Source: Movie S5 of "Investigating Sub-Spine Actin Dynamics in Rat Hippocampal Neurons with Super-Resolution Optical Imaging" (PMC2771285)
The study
The authors express actin fused to the photo-activatable protein EosFP in cultured rat hippocampal neurons and track single molecules to measure how actin filaments move and turn over in dendritic spines.

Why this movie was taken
It follows individual actin molecules within one spine; no drug is mentioned for it. Left: fluorescence image showing the shape of the dendritic process (probably green, unactivated EosFP-actin), with a yellow outline and a red pointer that the caption does not explain. Right: single-molecule channel in greyscale. Weak 405 nm light converts a few molecules to the red form, seen as spots with 532 nm excitation until they bleach or leave their filament; freely diffusing actin is too blurred to detect. The usual setting is 400 ms exposures every 2 s; playback is 20 times real time. 70 frames; no clock or scale bar.

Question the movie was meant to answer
How, if at all, do individual actin molecules move within a single spine?

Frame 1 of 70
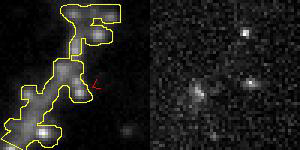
This is a stretch of hippocampal dendrite studded with spines, the small protrusions that typically receive excitatory synapses. Actin filaments give a spine its shape and help organise the synapse. They turn over constantly: monomers generally join at barbed ends, often near the membrane, and leave toward pointed ends, so a subunit within a treadmilling filament can stay still while the filament's ends advance. Myosin pulling or polymerisation pushing against the membrane can instead carry the whole filament, and its subunits, rearward. Following single actin-EosFP molecules asks which motion occurs inside one spine, and whether it is uniform.

The ensemble actin signal is stronger in several spine heads than in the adjoining shaft, consistent with filament-rich heads. Only a few molecules are photoconverted and detectable now. The faint haze of converted actin traces the dendrite about six camera pixels away from its place in the shape image, so the two panels are offset. Allowing for that, one compact spot lies inside the pointed-out spine's head, near its free edge, and another in the narrow upper shaft. A broader, elongated patch in the main shaft probably contains several unresolved molecules, and a faint spot lies at the edge of the lowest spine. Sharp spots over a 400 ms exposure suggest actin held in filaments, since free monomers would blur out. A single frame cannot yet show flow, direction or lifetime.

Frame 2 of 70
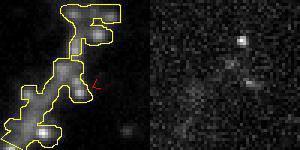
Individual actin subunits are appearing and disappearing from view within one sampling interval, about 2 s at the usual setting, while one in the pointed-out spine's head stays nearly fixed. There, the actin spot dims but shifts by less than half a camera pixel, consistent with a subunit held in a stationary or slowly moving filament.

The bright signal in the narrow upper shaft reappears clearly displaced, about three camera pixels farther down the shaft toward the pointed-out spine. The spine's molecule did not make that shift, which argues against whole-field drift. The jump looks too abrupt for steady filament flow, so one molecule was probably lost and another converted nearby, although a single molecule changing filaments or a moving filament remains possible.

A faint new spot near the base of the pointed-out spine may be a freshly converted molecule. The main shaft's patch fades to haze and the spot by the lowest spine is no longer distinct. Bleaching or release from filaments could explain both, and these frames cannot separate them.

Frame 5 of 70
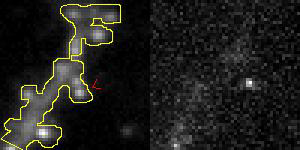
Two actin subunits, one in the pointed-out spine and one in the narrow upper shaft, meet different fates over about 6 s at the usual sampling. The one in the upper shaft holds its place to within about a quarter of a camera pixel and stays bright for three successive samples, then vanishes within one interval. That abrupt loss suits a single molecule bleaching or leaving its filament, and its fixed position beforehand weakens the idea that the earlier jump was part of continuing filament movement. It also shows that the shaft can hold filament-bound actin for several seconds.

The actin in the pointed-out spine persists with no resolvable displacement. Its signal broadens and brightens, fades, then returns as a compact spot, so the earlier dimming was not progressive loss. EosFP blinking, focus changes or a briefly overlapping second molecule could explain this. Any flow here is too slow to show yet.

The faint signal near that spine's base lasted only one sample. Diffuse haze now lies where the spine's base meets the shaft, perhaps mobile actin or out-of-focus molecules, while a new spot in the lowest shaft probably marks freshly converted filamentous actin.

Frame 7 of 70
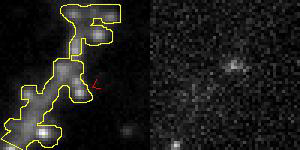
The actin subunit in the pointed-out spine is now lost from view after staying within about one camera pixel since the first frame, about 10 s at the usual sampling. It is compact and even brighter one sample before disappearing. Its small net shift, about 0.7 of a camera pixel across the head toward the dendrite's side, is too slight to tell slow filament movement from localisation error, but bleaching, blinking or release fits the sudden loss better than transport.

As it vanishes, a dimmer, broader actin signal appears near the spine's base, where haze lay earlier. The jump and change of shape argue against the same filament being carried there. More likely, other molecules were converted, perhaps several unresolved, out of focus or partly mobile; one molecule relocating cannot be excluded.

The actin in the lowest shaft stays in place across all three samples and remains bright, supporting its assignment to filament-bound actin. So far, the persistent subunits show confinement more clearly than directed flow.

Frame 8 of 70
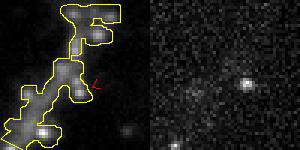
Actin in the pointed-out spine is visible again after one dark sample, as a bright, somewhat broader signal about 0.8 of a camera pixel from where the earlier molecule sat, across the head on the side facing the dendrite. A dark gap of about one sampling interval suits EosFP blinking, which weakens my previous leaning toward permanent loss. The small step during the gap, and the wider signal, make a second molecule newly converted in a neighbouring filament at least as likely; a slight movement of the filament itself cannot be excluded.

The broader actin signal near the spine's base fades to faint haze as the compact one returns. One molecule travelling to the base and back within two intervals is possible but unlikely. Separate, short-lived or partly mobile molecules probably explain the base signal, so the apparent hop should not be counted as flow.

Actin in the lowest shaft stays within half a camera pixel, which argues against the step being drift of the whole field. Faint signal along the middle shaft is too diffuse to assign to single filamentous subunits.

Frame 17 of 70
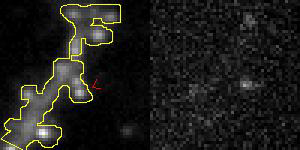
Actin in the pointed-out spine stays confined for another 18 s or so at the usual sampling. Its compact signal returns to nearly the same place in each sample, despite dimming sharply, recovering and then dimming again. Recovery without displacement fits a blinking subunit in a nearly stationary filament, or several molecules converted in turn at one actin-rich site. It argues against rapid transport, but slow rearward flow over this time could be too small to see. A fixed subunit is also compatible with treadmilling, since the filament ends are not visible.

A faint second signal holds its place for two successive samples about four camera pixels nearer the spine's base, close to the spine's second, inner actin-rich spot, then is lost; it may be a briefly bound or weakly emitting molecule. The lowest spine's head lights up weakly three times at about the same place, as conversions within a filament-rich head would. In the lowest shaft, the actin signal disappears, reappears once slightly displaced, then is lost again; blinking or replacement by a neighbouring molecule is likelier than flow. A new, broad signal where the upper side spine joins the shaft is too diffuse to call a single filamentous subunit.

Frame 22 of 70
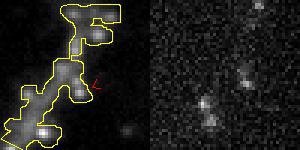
Actin in the pointed-out spine remains confined for about another 10 s at the usual sampling: its signal nearly disappears for one sample, then recovers in place. A faint extension toward the spine's base appears clearly only at the end, too briefly to count as flow. In the lowest spine's head, actin likewise appears, fades and returns at nearly the same site, suggesting blinking or successive conversions in a filament-rich region.

Elsewhere, actin changes position abruptly. In the uppermost spine's head, one compact signal holds for two samples, then another holds for two at a separate site several camera pixels nearer the shaft, suggesting replacement rather than smooth transport. The upper side spine's head also gives signal for two samples, then goes dark. In the main shaft between the middle and lower spines, a compact signal emerges from haze and shifts by nearly four camera pixels in one interval while its neighbours barely move. Replacement or local movement could explain this.

So within a few seconds several spine heads and the shaft each show filament-bound actin, but none of these signals follows a smooth path that would reveal flow.

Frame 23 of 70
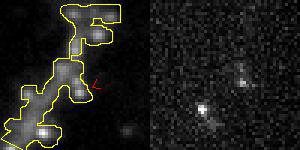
Actin in the pointed-out spine makes a small step over about 2 s at the usual sampling, a little over one camera pixel, mostly across the head toward the side facing the dendrite and hardly along the spine's axis. The signal stays bright and compact, and the step is several times the position noise of this spot, so localisation error is an unlikely explanation. A filament shifting within the head could do this, but so could a switch to another converted molecule in a neighbouring filament, so one step does not establish flow. The faint extension toward the spine's base is still present, favouring a second weak or partly mobile population over momentary noise.

In the main shaft between the middle and lower spines, the actin signal becomes much brighter and more compact while shifting along the dendrite; the simultaneous brightening favours a newly converted molecule over transport. Actin in the lowest spine's head fades to haze, and the molecule in the uppermost spine is lost, consistent with bleaching, blinking or release. The signals' different displacements argue against simple whole-field drift.

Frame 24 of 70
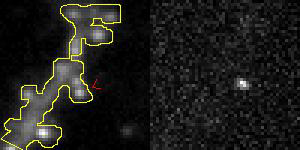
Actin in the pointed-out spine stays where it was one sample earlier, with no further step over about 2 s at the usual sampling. Its signal is brighter and rounder, and its centre remains at the new position. The small step across the head therefore persists, which a chance error in locating a dim spot would not do, yet it has not become steady rearward flow. Either another converted molecule in a neighbouring filament has taken over, or the filament moved once and stopped; slow or intermittent movement remains possible.

The faint actin extending toward the spine's base is lost as the main signal brightens, so it was probably a separate weak or mobile population.

In the main shaft between the middle and lower spines, the very bright actin disappears within one interval and leaves no displaced spot nearby. Such abrupt loss suits one molecule bleaching, blinking or leaving its filament better than gradual transport. The haze in the lowest spine is also gone, leaving the pointed-out spine with the only clearly detectable filament-bound actin.

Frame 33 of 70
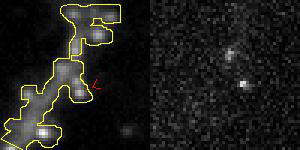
Actin in the pointed-out spine stays confined for about another 18 s at the usual sampling. Its signal dims and broadens once early on, then returns compact and bright, ending within about a quarter of a camera pixel of where it began. The earlier step across the head is therefore retained but not extended: the signal settled at a new place and did not keep flowing. A switch between neighbouring molecules, or one brief filament shift, would both leave this pattern. A subunit in a nearly stationary filament fits the later samples best, though successive conversions at one filament-rich site would look alike. Slow flow is not excluded: at a hypothetical 100 nm per minute, a filament would move only about 30 nm in this time.

Near the spine's base or adjoining shaft, a broader, elongated actin signal appears at the end. The spine signal remains in place at the same time, so that molecule has not been carried there. Newly converted actin, perhaps several unresolved or partly mobile molecules, is the likelier source; one sample cannot show whether it is filament-bound.

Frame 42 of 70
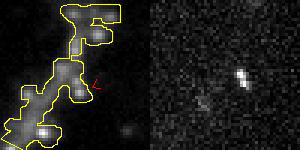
Two subunits are now visible in the pointed-out spine, so the movement of one can be judged against the other. The long-watched actin has stayed within half a camera pixel for another 18 s or so at the usual sampling, dimming sharply once and recovering in place, consistent with blinking or re-conversion at a nearly stationary filament site. In the last interval a second bright, compact actin signal appears between three and four camera pixels nearer the spine's base. The original remains, so this is most likely a newly converted molecule held in another filament, not transport.

The pair's spacing and orientation match those of the two actin-rich spots within this spine, so the two molecules probably mark two separate filament-rich sites in one spine.

Shaft actin behaves differently: the patch near the base shifts, fades to haze and reappears faintly without a steady direction, a compact signal in the narrow upper shaft lasts a single sample, and another diffuse signal now appears farther down. This suggests brief conversions or partly mobile actin, not a persistent filament-bound subunit.

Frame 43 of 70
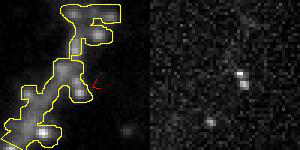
Both actin subunits in the pointed-out spine hold their places over about 2 s at the usual sampling, so the second has now lasted more than one sample, as a filament-bound molecule would. The one nearer the dendrite dims and narrows, making the pair easier to resolve, but neither shifts by as much as a camera pixel. Two neighbouring sites with no resolvable flow suggest that filaments in this head are nearly stationary on this timescale, though slow movement remains hidden.

The diffuse actin lower in the dendrite disappears while a compact signal appears several pixels away. The jump and sharpening favour loss of one population and conversion of a filament-bound molecule elsewhere over transport. If the offset that fits the pointed-out pair is applied, the new molecule falls in the actin-rich head of the lowest spine and the lost patch in the shaft, further supporting that offset. Faint new haze near the upper spines is too diffuse to assign to filaments.

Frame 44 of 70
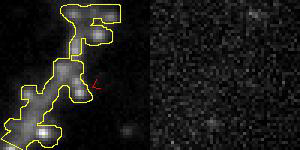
Both actin subunits in the pointed-out spine drop out of view within about 2 s at the usual sampling, leaving no displaced spot nearby. They held their places until the loss, so the filaments do not appear to have carried them away. Each could have bleached, blinked or left its filament. This site has gone dark and recovered before, so the loss does not yet measure filament turnover.

Actin in the lowest spine also dims to less than half, but stays compact and in nearly the same place. The diffuse actin along the shaft keeps its brightness, so weaker excitation does not explain three signals failing together, and the unbroadened spot in the lowest spine gives no sign of lost focus, though a small focus change cannot be excluded. Coincident blinking or bleaching is the simplest reading, and nothing here requires coordinated filament disassembly.

Among the upper spines, the faint haze is replaced by a somewhat brighter, broad patch a few pixels away. Some converted actin is therefore still detectable, but newly converted or partly mobile molecules explain this patch better than a single filament in motion.

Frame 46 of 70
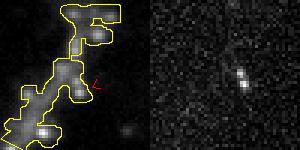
Both actin-bearing sites in the pointed-out spine light up again over about 4 s at the usual sampling, so the joint loss did not mean that both filaments had come apart. The outer subunit returns first, and the one nearer the dendrite one sample later, with the outer one brighter and still within about a camera pixel. The outer signal therefore did not travel inward to make the second. The pair keeps its earlier arrangement, which best fits subunits blinking in two nearly stationary filament sites, although fresh conversions at the same sites would look alike.

The staggered return favours independent blinking or conversion, but recovering focus could still contribute. Actin in the lowest spine and the patch among the upper spines do not recover with the pair, so a field-wide change alone does not explain the pattern. Faint haze near the spine's base, toward the shaft, is probably mobile or unresolved actin, too weak to track as flow.

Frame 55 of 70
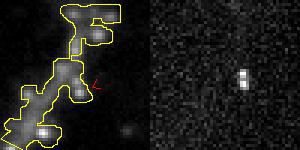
Actin in the pointed-out spine remains held at two neighbouring sites for about another 18 s at the usual sampling, but the subunit nearer the spine's base ends nearly one camera pixel to the side. That step comes within the last 4 s or so, while the outer subunit stays put, which argues against whole-field drift. Both signals are bright, so localisation noise is a weak explanation. The inner filament may have shifted locally, or another converted molecule nearby may have taken over. The step runs mostly across the line joining the pair and away from the dendrite, so it does not look like rearward flow.

Midway, the outer signal vanishes and only a dim, slightly broader patch remains at the inner site; both then return almost exactly in place. Blinking or fresh conversion in persistent filaments fits. The shaft's diffuse actin keeps its brightness through this dip, so weaker excitation is unlikely, although a brief focus change is not ruled out. No other spine shows a clear filament-bound molecule at the end.

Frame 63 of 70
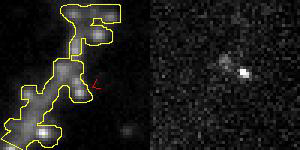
The two actin sites in the pointed-out spine move slightly apart over roughly 8 s at the usual sampling: the outer signal shifts about half a camera pixel toward the spine tip, the inner one about half as far toward the spine's base, and a wider spacing then persists while both are visible. Their opposite directions argue against drift and against one shared rearward flow. The outer signal dims as it shifts, so replacement by a neighbouring molecule is as plausible as local filament movement. It then disappears, through bleaching, blinking or release.

The inner actin brightens and elongates, perhaps as two unresolved molecules, but its earlier sideways step has not continued. A third compact signal appears for one sample beside the pair. With the panel offset it falls outside the outlined spine, so I would not assign it to this actin network. A broad patch at the spine's base appears, fades for one sample and returns at the same place. It first shows while the outer signal is still bright, so that molecule was not carried there; separately converted shaft actin is the likelier source.

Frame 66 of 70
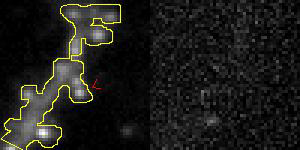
The last visible actin subunits in the pointed-out spine are lost over about 6 s at the usual sampling, without being carried away. The inner site stays within about one camera pixel, bright for two samples, then clearly dimmer, then dark. That partial drop before full loss would fit two unresolved molecules failing in turn, as its earlier elongation suggested, although blinking or defocus could also dim one. Bleaching, blinking or release remain possible. No matching signal emerges toward the shaft, so rearward transport is not needed to explain the loss.

Elsewhere, the broad actin patch near the spine's base vanishes first. Diffuse signals then appear for one sample in the main shaft, a weak signal in the upper shaft lasts two, and a small compact one lasts two near the actin-rich end of the uppermost branch. Most of these probably reflect brief conversions or partly mobile actin. A dim signal now lies at the lowest spine's head. It is the first clear one there in many samples, but one sample cannot establish filament binding.

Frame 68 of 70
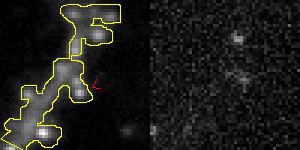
Actin in the pointed-out spine gives signal again after the dark sample, so filament-bound or confined actin remains there. A compact signal first appears within about one camera pixel of the familiar inner site. In the next sample it is gone, and a dimmer, broader signal lies about two and a half camera pixels nearer the spine tip, between the inner and outer sites. That step is shorter than the spacing at which both sites earlier glowed together, so the dim signal need not be the outer site relit. A weak signal from both sites at once, a molecule in between, or one molecule moving outward would look alike; blinking or fresh conversion needs no flow.

A bright, compact actin signal appears in the narrow upper shaft, near the weak haze seen about 4 s earlier. A freshly converted, filament-bound subunit fits, so shaft actin is probably not all mobile, though one sample cannot confirm binding.

Actin near the lowest spine is lost, and paired signals in or beside the lowest shaft last one sample, giving no traceable movement.

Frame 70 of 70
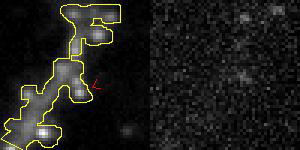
Actin in the pointed-out spine stays within the small area of the two earlier sites to the end, without sustained flow. The dim signal that lay between them is next seen little more than one camera pixel back toward the inner site, about 2 s later at the usual sampling, then becomes a dim, elongated patch reaching part of the way toward the outer one. These back-and-forth shifts of a weak, broad signal fit blinking, overlapping molecules or position error better than one subunit being transported. The whole record therefore supports largely confined filament actin here, with the position changing in small, irregular steps and no steady stream.

In the upper shaft, actin shifts about two camera pixels sideways as it dims and broadens, then leaves only faint haze. That weakens my suggestion of a stably filament-bound subunit there; partly mobile actin or successive conversions now fit better. At the end, two compact signals appear, one in the shaft between the upper spines and one at the uppermost spine's head. They are probably newly converted molecules, but cannot be followed further.

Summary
Dendritic spines hold shape and organise synapses with actin filaments that constantly gain and lose subunits. Sparse conversion reveals a few EosFP-actin molecules, and those bound to filaments stay sharp. At the usual 2 s sampling, the movie spans about 138 s. The two panels are offset by about six camera pixels; with that allowed for, the followed molecules lie inside the pointed-out spine.

There, actin appeared repeatedly at an outer site from the start. Between frames 1 and 27 (about 52 s) this signal moved about two camera pixels across the head, from its free edge to its bright centre, partly in two small jumps (frames 6–8 and 22–23), then held for about a minute. A bright inner site appeared at about 82 s (frame 42), after faint signals near it earlier. Both went dark at about 86 s and were back by 90 s, suggesting blinking or fresh conversion at persistent sites. From about 110 to 118 s they moved apart by between half and one camera pixel. Both were lost by 130 s, then weak signals wandered between the two sites until the end. Shaft actin was mostly brief and diffuse, though compact signals held in place for about 4 s in the upper shaft (frames 2–4) and 8 s in the lowest shaft (frames 5–9).

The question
Partly answered. Over seconds, filament-bound actin in this spine is largely confined: signals repeatedly return in place (frames 43–46), and two neighbouring sites persist side by side (frame 55). No rapid or shared flow is visible. The early shift is real on this scale, since the later plateau scatters by only about 0.15 camera pixel and the surrounding dendrite's haze did not move by a comparable amount. It ran mostly across the spine, not along its axis toward the base. Blinking and successive conversions prevent me from calling it one molecule's track; Eos proteins do blink over several seconds (mEos3.2, PMC7536177). The opposite small shifts by frame 60 suggest that motion differs within the spine. In the caption of Movie S3 red pointers mark randomly moving molecules; whether the red pointer means that here is not stated. Speeds cannot be given in nanometres without a scale bar.

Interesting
First, the outer signal's early shift then pause could mean filaments move inward from the membrane before joining a stable core, or that molecules were converted in turn at sites nearer the centre. Drift is unlikely, but confidence in filament movement is low. Brighter dyes giving unbroken tracks would separate the two, and myosin II or polymerisation inhibitors could identify a driving force.

Second, two recurring sites match the spacing and orientation of the spine's paired ensemble actin foci, suggesting separate filament domains within one head. I am moderately confident of the sites, but not of separate turnover. Registered two-channel imaging with synapse markers, and photobleaching each focus, would test this.

Third, actin signals recur for longer in this spine than in the shaft, perhaps reflecting more stable filaments. In CA3 spines, bleaching experiments found about a fifth of actin stable and about two thirds dynamic (PMC4447372), so both kinds could be sampled here. Confidence is low: few molecules were seen, and repeated conversion can mimic a long life. Lifetimes from many spines and shafts, corrected using fixed samples, then compared with jasplakinolide-treated neurons, would test it.

